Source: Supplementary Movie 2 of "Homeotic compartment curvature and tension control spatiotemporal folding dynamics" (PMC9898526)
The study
The authors ask how the neck fold between the head and thorax of Drosophila forms in the pupa, using imaging, genetics and laser ablation to examine the parts played by the homeotic gene Deformed (Dfd), actomyosin and tissue geometry.

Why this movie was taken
It is a descriptive dataset of where several proteins lie in the dorsal neck region. No mutant or drug treatment is indicated. Five panels are shown at 14, 18, 21 and 24 h after pupa formation (hAPF), printed on the frames; the 8 frames hold only about 4 distinct images. a: Ecad::3xGFP (green, adherens junctions, cell outlines) and Dfd (magenta, nuclei; the authors' marker of neck cells). b, c: MyoII::3xmKate (magenta, myosin II) and F-actin (green), apical in b and basal in c. d: Tollo::YFP (green, a Toll-like receptor). e: Dg::GFP (green, Dystroglycan, an extracellular matrix receptor) and Dfd (magenta). Scale bar length, the meaning of the inset and arrowheads in e, and whether panels share an animal are not given in the text available.

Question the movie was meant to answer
Where are these proteins located in the neck region and neighbouring tissue, and does this change with developmental time?

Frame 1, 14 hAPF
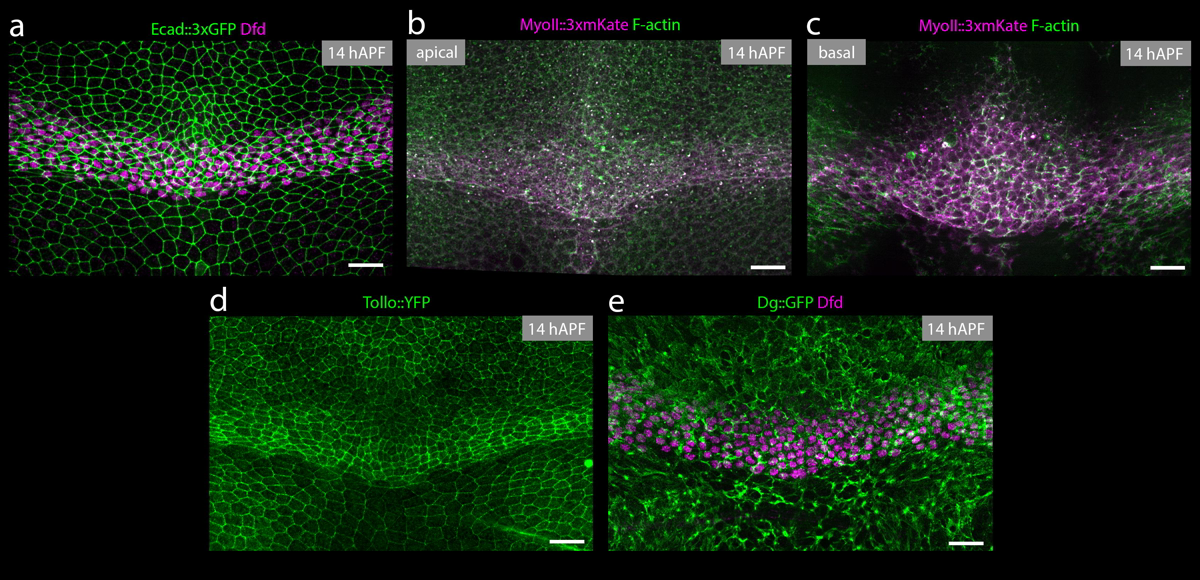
The dorsal neck is a strip of a single continuous epithelium joining head to thorax, and by 14 hAPF it already has its own molecular identity. Dfd, a homeotic transcription factor, marks the neck nuclei as a transverse band several cells deep, bowed at the midline toward the thorax. Ecad shows an unbroken junctional network across both borders, so force can pass between neck and neighbours; neck cells have small, crowded apices, roughly half the area of thoracic ones.

In other epithelia, myosin II pulling on F-actin lowers apical area or tenses a tissue line, and a border of Toll-8 (Tollo) expression can be enough to recruit myosin to junctions (PMC9116419). Here apical myosin, and more modestly actin, are already enriched in the band, and a thin actomyosin line already traces its thorax edge. A midline myosin extension may mark where the left and right halves met. Tollo is raised along neck-cell outlines, less so at the midline. It is not exclusive to the neck: lateral thorax cells carry it too, while the medial thorax is low. Basally, both cytoskeletal proteins outline neck cells around the midline, and already run partly along the band at its far flanks. Dystroglycan, which links cells to matrix, forms a basal-looking meshwork throughout and is at least as strong among the Dfd nuclei as in neighbouring tissue, so the neck is not yet set apart by it.

No deep fold is evident from this surface view. The later stages will test whether these patterns sharpen as the neck folds; localization alone cannot show which protein drives it.

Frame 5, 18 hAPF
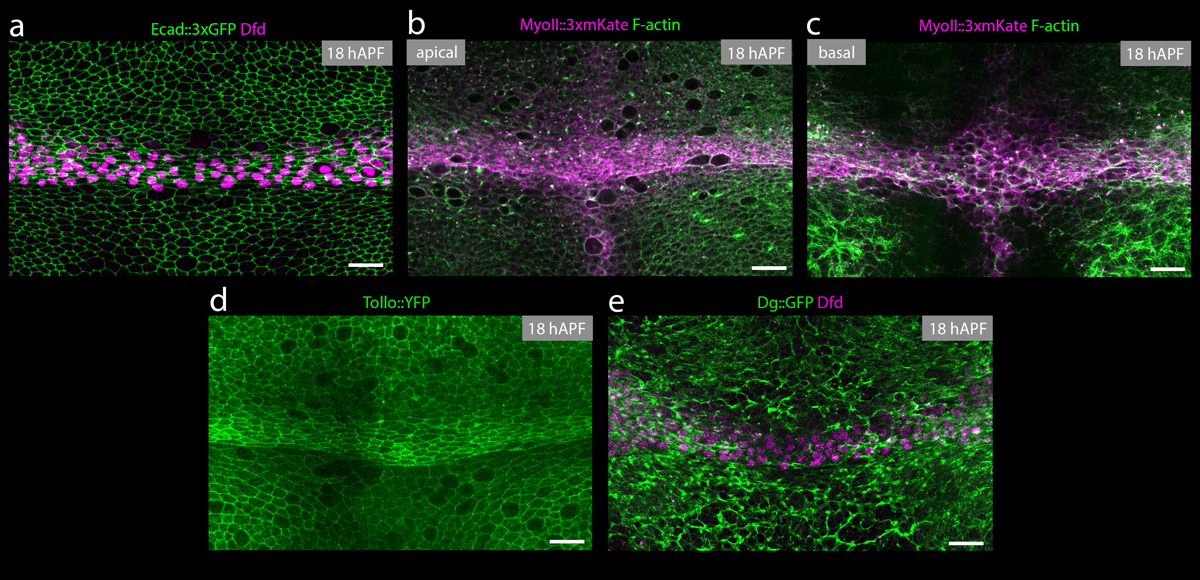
The neck band has narrowed front to back and straightened by 18 hAPF: Dfd nuclei occupy fewer rows, and the bow toward the thorax is much flatter in the Ecad view, though it persists in the Dystroglycan view. Apical myosin now stands out more strongly against neighbouring tissue, and its line along the thorax edge is brighter, like a supracellular cable. Neck apices are already stretching along the band: at the midline, Tollo outlines that showed no preferred direction at 14 hAPF now run mostly across the animal. Basally, actomyosin on either side of the midline has changed from cell outlines to strands running along the band, while midline cells keep a honeycomb pattern. This alignment would suit tension along the neck, which could straighten and narrow it, but tension is not measured here.

Cells flanking the neck have smaller apices, by roughly a third in head and thorax, and scattered large, round cells are probably rounding for mitosis, so division likely contributes to the smaller size. Tollo remains raised in the neck but contrasts less with its surroundings. Dystroglycan has become sparse around midline neck nuclei but stays plentiful in the lateral neck. Basal actin is strong but myosin-poor in the lateral thorax, so myosin enrichment there remains neck-biased. A deep fold is still not evident.

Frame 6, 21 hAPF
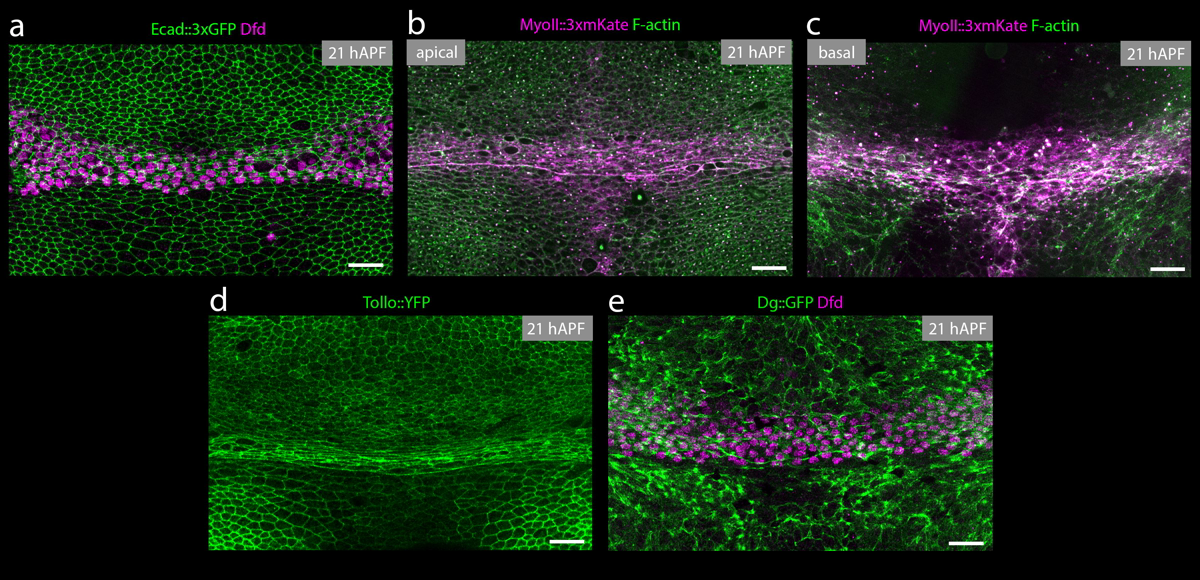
By 21 hAPF the neck's basal actomyosin is beginning to align across the midline. Myosin- and actin-rich strands from either side now reach toward each other, but open cell outlines still lie between them, so midline cells lag behind the flanks and have only partly joined the alignment. Apically, the actomyosin line at the thorax edge, present since 14 hAPF, is now sharp and nearly straight, resembling a supracellular cable. Tollo marks a narrow stack of long, parallel outlines, as expected if neck apices are stretching further along the band, or if the surface is beginning to tilt and crowd its junctions in projection.

Such alignment could carry tension around the neck and, on a curved surface, pull it inward, but neither force nor depth is shown. Dfd nuclei do not narrow further and flare at the flanks, so the 18 hAPF narrowing was not a steady trend in the nuclear band; its bow toward the thorax, though, is nearly gone. Dystroglycan is again present as a thin network among the midline nuclei, about as strong as in the adjacent head, so its low level at 18 hAPF did not deepen and may partly reflect focal plane or animal. Large round cells are now rare in head and thorax but several remain within the neck, some with Dfd signal spread through the cell, as expected when the nuclear envelope opens in mitosis. Division therefore probably slows in the neighbours before it slows in the neck.

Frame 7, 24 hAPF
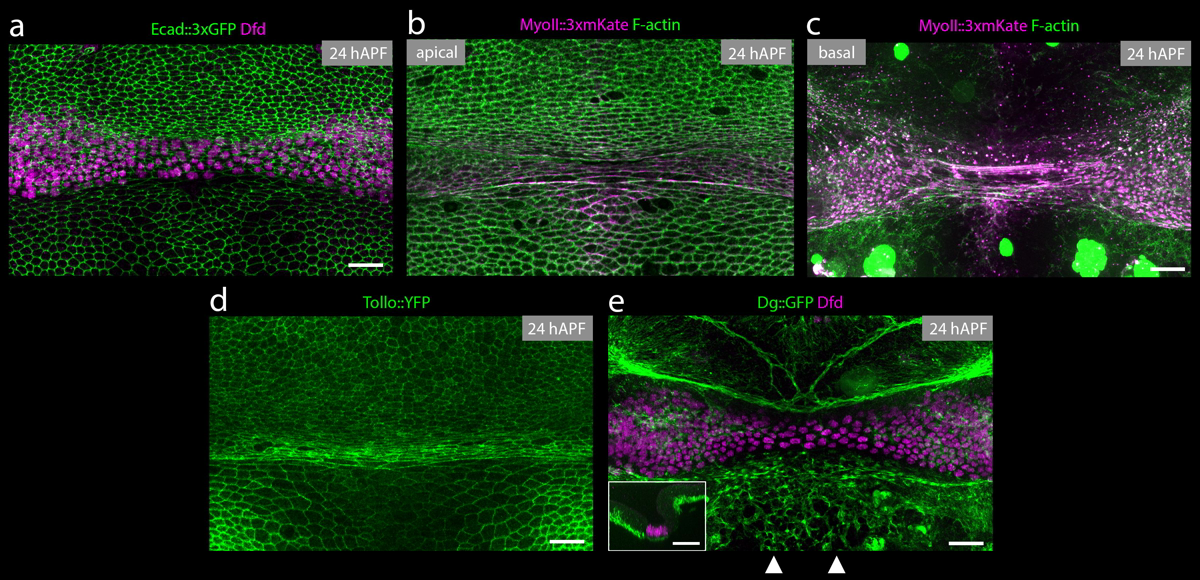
By 24 hAPF the neck has folded in. The inset, which looks like a cross-section, shows the epithelium dipping steeply between its neighbours with Dfd nuclei at the bottom of the fold, and apically a dark crease separates head from neck at the midline. The Dfd band is now an hourglass, narrow at the midline and broad at the flanks, and its thorax border has reversed its bow and arches toward the head.

The neck's basal actomyosin has gathered across the midline into thick, parallel, myosin-rich bundles, replacing the mix of strands and cell outlines of 21 hAPF. Lateral neck cells instead show many separate myosin spots, so the bundling looks regional, although the image plane may cut the lateral cells at another depth. In the Dystroglycan view, midline Dfd nuclei are drawn out along the band, suggesting the whole cell is stretched, not just its apex. Apically, a sharp actomyosin line persists at the thorax edge, while the broader myosin enrichment stands out less, probably because the neck surface has dropped below this plane; Tollo still marks long, stacked outlines.

Dystroglycan is almost absent at the level of the midline nuclei, but the inset shows a thin layer still lining the neck's basal side, at under half the intensity of the flanking epithelium. The neck is therefore reduced in Dystroglycan rather than lacking it; weaker matrix attachment is a guess. The dense line along the head border may be that epithelium's basal surface cut edge-on. Large actin-bright bodies basally are probably underlying non-epithelial cells.

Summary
The neck is a Dfd-positive strip within one continuous head–thorax epithelium, and it becomes mechanically specialised over ten hours. At 14 hAPF its cells already have small apices, enriched apical actomyosin, a thin actomyosin line at the thorax edge, raised Tollo and a honeycomb of basal actomyosin. By 18 hAPF the band is narrower, apical myosin contrasts more with its neighbours, the edge line is cable-like, neck apices stretch along the band, and lateral basal actomyosin does the same. By 21 hAPF alignment begins to reach the midline and Tollo marks long, stacked outlines. By 24 hAPF basal myosin forms thick midline bundles, midline nuclei are elongated, the band's bow has reversed, and the inset, probably a section, places the neck nuclei at the bottom of a fold. A plausible reading is that Dfd defines the territory and tension aligned along it pulls the curved tissue inward. This movie measures neither force nor causation. The study's other movies support the idea: cut edges retract along the neck both apically and basally, and a severed neck flattened under a coverslip barely sinks.

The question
The movie answers the question clearly for broad patterns and partly for timing. Ecad is junctional throughout, in neck and neighbours alike. Apical myosin is neck-enriched from 14 to 21 hAPF, with its strongest contrast at 18; its thorax-edge line is present at every stage and dominates at 24. Basal actomyosin changes from honeycomb (14) to lateral strands (18), partial midline alignment (21) and midline bundles (24). Tollo is raised in the neck at every stage, though also present in the lateral thorax, with outlines lengthening from 18 hAPF. Dystroglycan is in the neck as strongly as in its neighbours at 14, lower at the midline at 18, comparable to the adjacent head at 21, and clearly reduced by 24 hAPF, when a thin basal lining remains. Four snapshots, possibly from different animals and focal planes, leave the exact order and protein amounts uncertain.

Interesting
First, a midline myosin stripe crosses the neck and extends into the thorax at all four stages, while thoracic Tollo is low near the midline at 14, 21 and 24 hAPF and only weakly so at 18. It could be a seam between left and right halves with its own mechanics. I am confident of the stripe, less so of what the Tollo dip means, since curvature could contribute. Imaging both proteins together and cutting the stripe would test this.

Second, large round cells are common at 18 hAPF in head and thorax, with some in the band; at 21 hAPF most of those left are in the neck. A division pulse could loosen the tissue before midline bundling. Mitosis is likely, the mechanical role speculative; a mitotic marker and blocked division would test it.

Third, at 24 hAPF thick basal bundles lie where Dystroglycan is lowest, whereas lateral cells have myosin spots and more residual Dystroglycan. In the wing disc, local loss of another matrix receptor, integrin, raises basolateral contractility and starts a fold (PMC11961693), so reduced matrix adhesion might permit bundling here. Against a simple release, Dystroglycan still lines the neck's base. The regional match could also partly reflect imaging depth, and causality is unknown; raising or removing Dystroglycan in the midline neck and filming basal myosin would test it.

